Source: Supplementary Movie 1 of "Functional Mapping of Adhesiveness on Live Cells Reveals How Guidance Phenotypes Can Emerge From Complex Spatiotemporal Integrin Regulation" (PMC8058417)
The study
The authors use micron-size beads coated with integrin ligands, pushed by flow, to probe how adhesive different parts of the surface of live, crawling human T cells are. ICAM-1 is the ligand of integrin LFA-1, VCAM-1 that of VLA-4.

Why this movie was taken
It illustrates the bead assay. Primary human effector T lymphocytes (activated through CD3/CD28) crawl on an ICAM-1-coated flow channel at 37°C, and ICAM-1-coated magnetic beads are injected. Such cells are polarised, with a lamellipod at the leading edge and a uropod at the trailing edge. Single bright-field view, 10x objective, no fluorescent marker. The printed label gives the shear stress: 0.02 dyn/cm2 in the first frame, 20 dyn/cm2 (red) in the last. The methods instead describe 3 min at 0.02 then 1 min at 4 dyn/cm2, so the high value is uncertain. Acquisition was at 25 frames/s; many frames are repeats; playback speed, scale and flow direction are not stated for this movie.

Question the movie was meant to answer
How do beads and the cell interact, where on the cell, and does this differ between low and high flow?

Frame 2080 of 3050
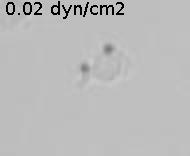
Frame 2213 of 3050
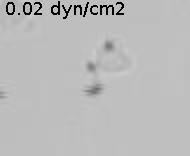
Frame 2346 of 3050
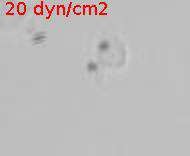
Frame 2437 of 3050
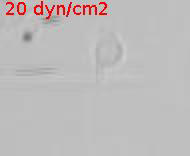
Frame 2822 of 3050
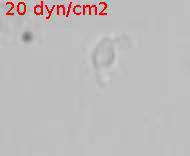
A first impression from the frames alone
The tail does not trail downstream: it swings across the flow at low shear and stays crosswise at the high-shear label. Seen: at 1884-1996 the tail points obliquely downstream. By 2176-2213 it has swung to nearly perpendicular to the flow, and it stays crosswise at 2437-2822 while fast streaks pass along the flow. It then shortens and is not bent downstream. Established: a detached uropod acting as a passive wind vane is one explanation for upstream crawling of T cells on ICAM-1. Inference: this tail is not behaving as a free vane. It may be stuck to the channel, too stiff to bend, or exposed to much less force than the label says. This bears on both the steering model and the claim that the rear is weakly adhesive.

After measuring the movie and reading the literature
T cell tail stays crosswise to flow
In one crawling T cell the tail swung from pointing downstream to pointing across the flow before the flow label changed and then stayed there; this looks like an ordinary turn under a flow that rose late, but neither the cause nor whether the tail touched the surface could be tested.

What could not be tested comes first. This is one cell in one movie. No other opened movie shows crawling under imposed flow, tail contact was not imaged, and wall shear could not be calibrated. One test, tail against direction of movement, came out partly against my reading.

The observation itself stands. From downstream, the tail turns from about -8 degrees at frames 1783-1840 to 89 just before the label turns red at 2251. It remains at 90 or more in 6 of 6 later windows by two partly independent measures. But it was also crosswise in most early low-shear windows, at 89-98 degrees in frames 1-480, so the position is not special to high shear.

The cell was turning too. Before the label change its movement rotates in the same sense as the tail in 5 of 5 windows, although the tail leads by 8 to 40 degrees. From 2341 the body's long axis is roughly vertical, in line with the tail. An ordinary turn is therefore the simplest account of the swing. After the label change, 4 of 5 windows clearly disagree with a tail that merely trails behind: the body centroid shifts about 11 pixels downstream and the tail does not follow. Part of that is the cell narrowing from its upstream side. The tip hardly moves meanwhile, which would suit a stuck tip; yet the same tip had just slid some 33 pixels upstream, and a bright blob at the tail end could mean a raised tail. Stuck, stiff and lightly loaded tails remain open.

The load is doubtful. The one readable bead at 2341, well after the label turned red, had a field offset of 3.9 pixels, within the 0-4.6 range of the low phase. Two of two readable passing beads later gave about 14. That is three to four times the fastest low-phase beads and over fifteen times the slowest. So the rise seems late, leaving at most about half a minute of strong flow, and probably smaller than labelled. The second part is weak, because bead heights are unknown and very fast beads would not be seen.

The paper does not measure tail angle. Fig 1E already shows tails across the marked flow, and the forward index on ICAM-1 is only about 0.3. Fig 8F finds no front-rear difference in basal high-affinity LFA-1, while the cartoon in Fig 3C draws a raised rear. The review PMC10651737 describes how an attached rear would hamper the vane. What is left as new is one angle trace. It does not test the steering model or the weakly adhesive rear.

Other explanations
1. Tail tip held by the ICAM-1 surface after the label (30%, may coexist). For: tip nearly still over 2251-2760 while the body centroid moves about 11 px downstream and the tail tilts to 109-114 (1 of 1 cell). Some Movie 4 control cells appear to have narrow tails dark in RICM (by eye, not counted, no flow). Against: the tip slid about 33 px upstream from 1860-1910 to 2206-2247; much of the centroid shift is narrowing, since the upstream edge retracts while the left edge moves only about 4-5 px (read); a bright blob at the tail end (1, 541-739, 2845-3007) could be a raised uropod. Contact untested.
2. Tail free but too stiff to bend (20%, may coexist): untested.
3. Flow at low shear turned the tail: <5%; it turned away from downstream.
4. The bound bead turned the tail: <10%; its drag points downstream, and the tail stayed crosswise after it left by 2437. Bead masking may bias angles before that.
5. Splice, drift or compression artefact: <5%; no repeated kept frames, ray score 5.5-11 against about 0.

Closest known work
Nearest opened: PMC8058417 (source): same assay, crosswise tails visible in Fig 1E, weak upstream index in Fig 5A; no tail-angle time course. PMC10651737 (review, passages opened): wind-vane uropod and bistable models, with rear attachment hampering the vane; no such single-cell case. PMC6527389 (passages opened): T cells on ICAM-1 under flow, some first moving downstream and then turning upstream; cites perpendicular crawling on ICAM-2; no tail angles. PMC13741953: abstract opening only. Valignat 2013 could not be opened; Valignat 2014 and Hornung 2020 did not come up in the searches and are known here only as cited. What is left as new: an angle-against-time trace of one cell.

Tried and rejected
My first claim, that the tail simply trails opposite to body movement, failed after the label change (4 of 5 windows clearly disagree) and was narrowed. Hand-read interlace offsets were replaced by a fit. Whole-cell segmentation failed after about frame 1225. Tail angle in 480-800 and 1010-1780 was not measured (short, hidden or ambiguous tail). Early centroids in a check differ by a few pixels from a check because of the tail and masks. Shear could not be calibrated: scale, time base and bead height are not given, and only every sixth frame was available. Movie 4 RICM was viewed but not scored.

